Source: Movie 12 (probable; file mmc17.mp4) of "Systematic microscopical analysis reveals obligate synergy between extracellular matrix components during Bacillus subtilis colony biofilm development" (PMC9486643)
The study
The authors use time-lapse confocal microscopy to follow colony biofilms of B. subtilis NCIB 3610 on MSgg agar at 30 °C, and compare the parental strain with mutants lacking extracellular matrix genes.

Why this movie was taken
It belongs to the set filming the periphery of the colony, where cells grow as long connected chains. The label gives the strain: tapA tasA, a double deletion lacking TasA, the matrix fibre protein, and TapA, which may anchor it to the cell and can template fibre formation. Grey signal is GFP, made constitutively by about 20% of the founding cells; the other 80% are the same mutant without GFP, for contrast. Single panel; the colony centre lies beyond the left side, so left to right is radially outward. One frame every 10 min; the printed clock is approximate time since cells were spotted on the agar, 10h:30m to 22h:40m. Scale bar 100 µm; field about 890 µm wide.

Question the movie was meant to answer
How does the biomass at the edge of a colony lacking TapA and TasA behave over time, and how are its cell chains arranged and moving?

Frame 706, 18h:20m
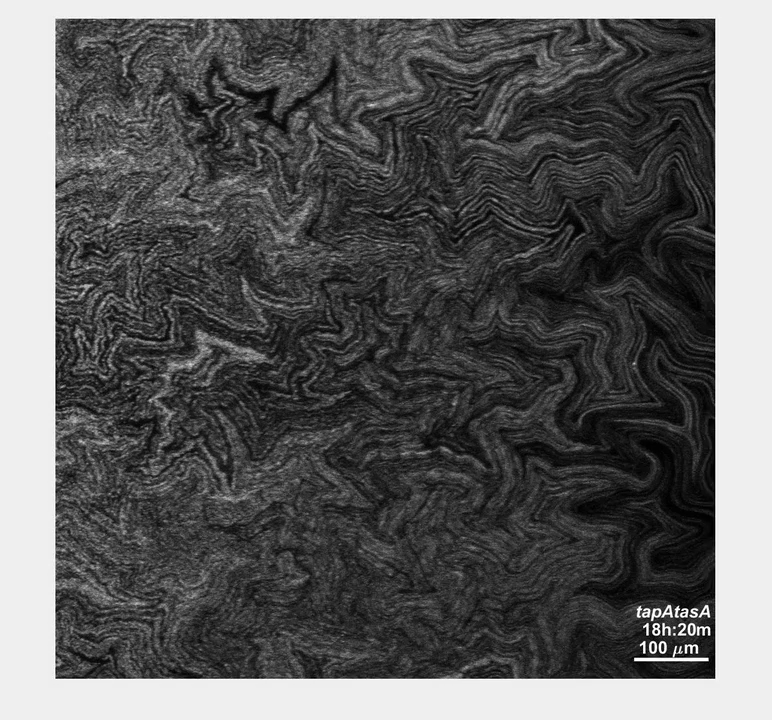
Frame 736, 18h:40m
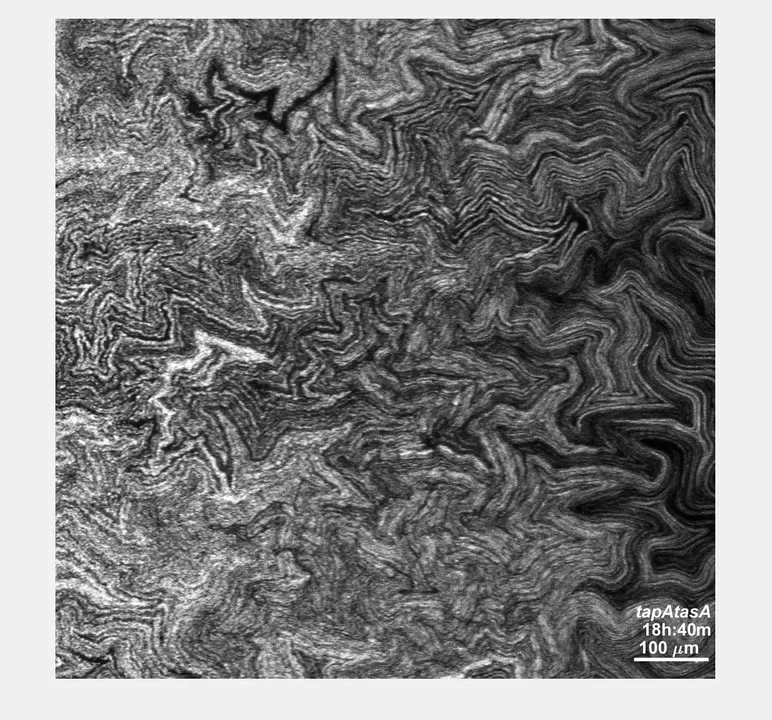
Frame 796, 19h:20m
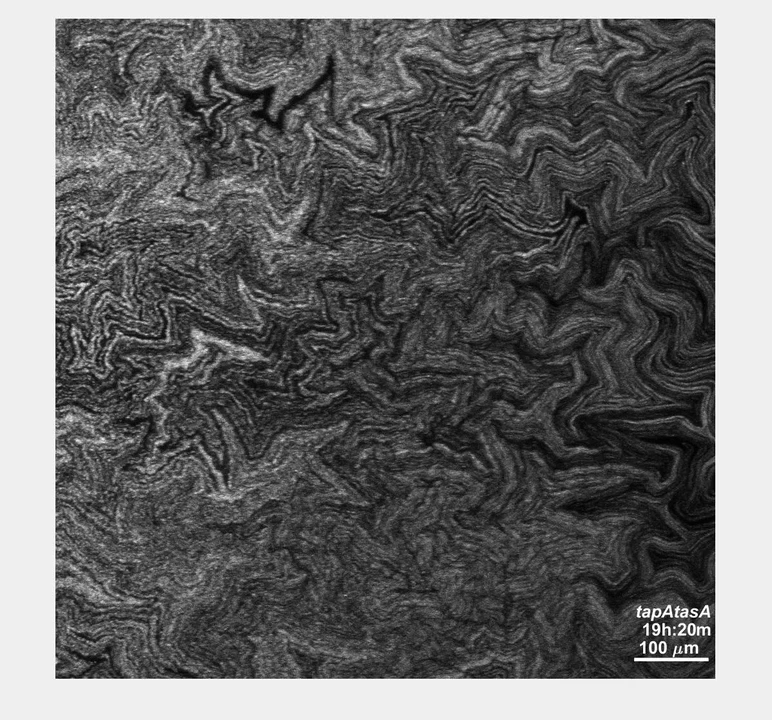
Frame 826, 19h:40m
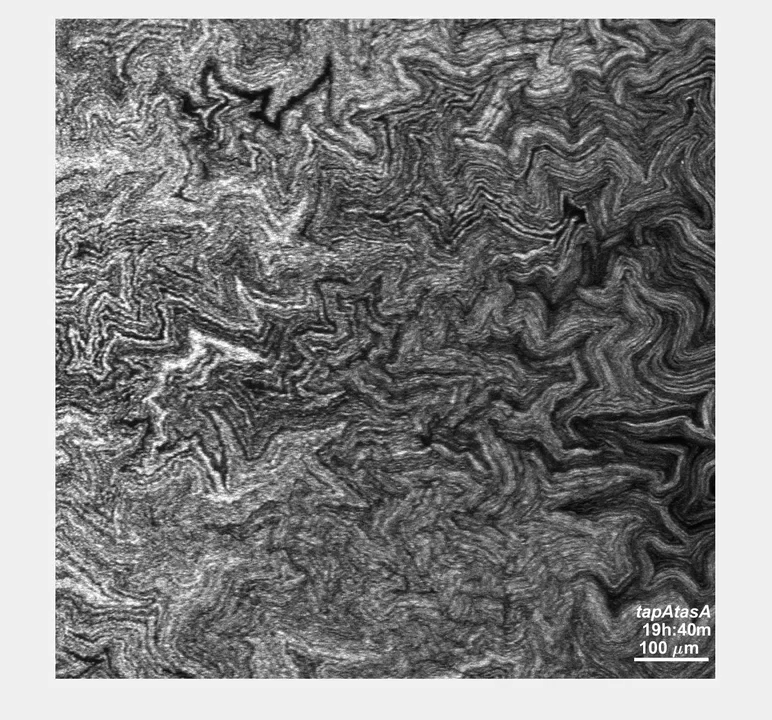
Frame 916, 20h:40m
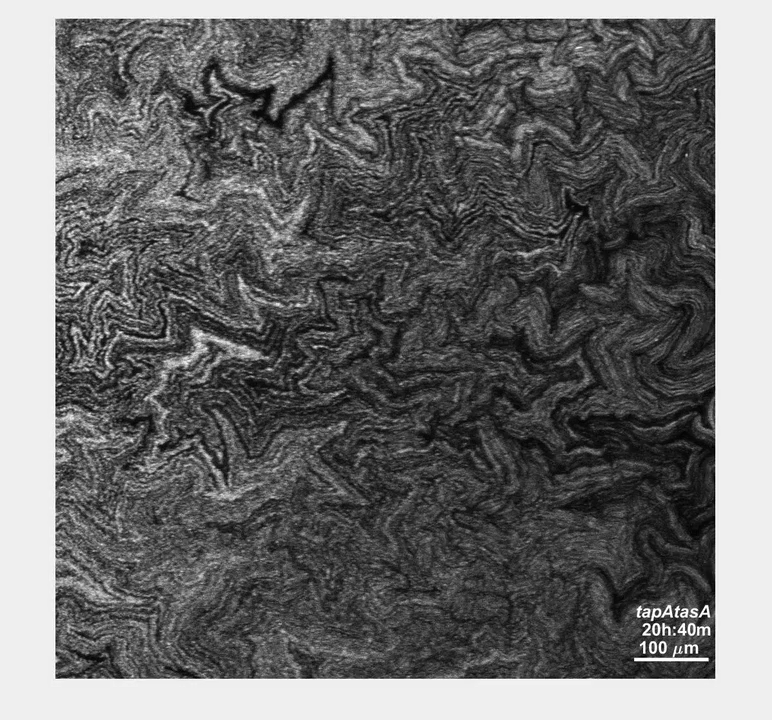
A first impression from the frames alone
Outer strands keep lengthening with almost no area gain, so the extra biomass must go somewhere unseen. Measured in the notes: outer strands lengthen at about 0.3 per hour at 18h:20m-19h:20m and 0.14 per hour at 19h:40m-20h:40m, while outward travel is about 10 µm or less per interval. Established: rod cells elongate at nearly constant width. Inference: if layer thickness and packing were fixed, longer strands would need proportionally more area. Folding alone does not solve this, because a folded strand still occupies its own width. The lanes must therefore narrow, gaps must fill, or biomass must leave the plane. Late crumpling may thus mark a switch from spreading to thickening or denser packing, at a stage when the edge looks stalled. The notes describe length as stored in folds but do not close the area budget.

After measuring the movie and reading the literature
Cell strands lengthen and thin behind colony edge
In one film of a matrix-deficient Bacillus subtilis colony, strands of cells well behind the spreading edge keep lengthening while only about a quarter of that growth shows up as extra area, because the strands are squeezed sideways; where the rest of the cells go cannot be seen in this film.

What cannot be answered comes first. This movie is a maximum intensity projection, so whether surplus biomass stacks upward or packs more closely is untested.

The mat at this colony's edge consists of long cell chains side by side, green chains marking lanes. The first reader saw outer strands lengthening after the front had left the field although the mat barely moved.

That is real in this field. Flow between consecutive images, resolved along and across the strands, shows lengthening with narrowing in 18 of 18 intervals and 36 of 36 blocks between 18.33 and 21.33 h; area gain is under half of lengthening in 32 of 36 blocks. Over those three hours followed strands lengthened 1.41-fold and patches grew 1.11-fold. Area takes up about 23% of lengthening. The reader's rates were about half again too high. Known deformations were recovered, and the static inner mat gave near zero. Matching the intensity pattern across the same lanes gave widths of 0.85 after one hour and 0.76 by 20.67 h, though it borrows position from the flow and agrees with it only weakly site by site.

One measure went against this: average lane spacing did not fall. Tested on a frame warped by the measured flow, it also predicted almost no change, so it is uninformative. Filling of resolved dark gaps is too small (3.6% to 2.1%, rising again later), although dark lanes narrow faster late on.

The late switch is not supported: area was already only 26% of lengthening at 17-18.3 h. There is instead an earlier, gradual shift. During spreading, lanes narrow in 14 of 14 sampled intervals in all three zones behind the front, while the area share falls from 0.72 to 0.50 to 0.46 with distance. It also falls with time, so distance and tissue age are not separated.

Single movies of tapA, sipW and epsH show the same signs, but epsH has a small area share in only 1 of 4 intervals. Wild type was not tested.

I infer that lengthening chains crowd sideways and the excess goes mainly into depth. A width near 0.55 of its 17 h value by 21.3 h is hard to fit in one layer, and the paper says mutants' peripheral monolayer becomes thicker tissue. It also says most mutants keep a monolayer look over a larger zone, and suggests tighter packing.

Figs 3, 5, 6 and 7 plot no length-versus-area account. Growth-driven buckling and lift-off in chaining B. subtilis is published (PMC6533293). This is a quantified case of a known process. The raw stacks (S-BIAD474) could settle the destination.

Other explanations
1. Late switch within or just before the stated window, ~0.05. Against: area share 0.26 before and 0.23 in the window. For a softer version: there is an earlier, gradual shift from area gain to crowding with distance and time.
2. Resolved gap filling as main sink, ~0.05. For: dark fraction falls 3.6% to 2.1% and one void 229 to ~180 px. Against: far smaller than ~25% narrowing; darkest and brightest fifths narrow at similar rates at 17-19.3h (-0.223/-0.200, -0.163/-0.139), though dark narrows faster later (-0.123 against -0.081). By 22.17h dark fraction (3.2%) and void (294 px) are back up. Gaps below resolution are untested.
3. Denser packing without stacking, ~0.25. For: the paper suggests tighter packing in mutants. Against: size of cumulative narrowing. Untested.
4. Tracking, focus or display artefact, ~0.05. Against: synthetic and static controls, profile match, other movies. For: the profile match is not fully independent of the flow and agrees only weakly site by site; one whole-frame jump at about 19h:10m-19h:30m, to which strain is insensitive.
5. Loss of cells by lysis or motility, <0.05, untested.

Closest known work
Nearest opened besides the source: PMC6533293 (keyword passages): chaining B. subtilis, growth-driven buckling, stress build-up and vertical lift-off at -1/2 defects. Same mechanism; left as new is a measured split of strand growth into area gain and sideways narrowing, graded behind the front, in matrix mutants.
PMC9486643 (source, opened): same movie; qualitative thickening; no such split found.
PMC4403855 (keyword passages): single-layer bundles elongate and fold to drive expansion; tasA loops smaller and more folded; no area budget in the passages read.
PMC12106844 and PMC6411370 (abstracts only): E. coli colonies limited by mechanics, the former through verticalization of interior cells; different organism.

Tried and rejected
Average lane spacing showed no narrowing. I first blamed lost fine lanes; a direct test shows instead that the measure barely responds to the measured flow, so it neither supports nor refutes. Restricting it to points that stay coherent did not change this (start-to-end ratio 0.98-1.06).
Material brightness relative to the inner mat rose 0.48 to 0.60 (17.2-19.7h), then drifted to 0.56; not used, since display brightness flickers and a projection is not thickness.
Joblib flow run returned nothing. mmc12 and mmc13 were initial-growth films. Late switch tested and rejected for the stated window.
Could not be run: height, chain counts, wild-type edge film (five-movie limit reached), separation of tissue age from distance.

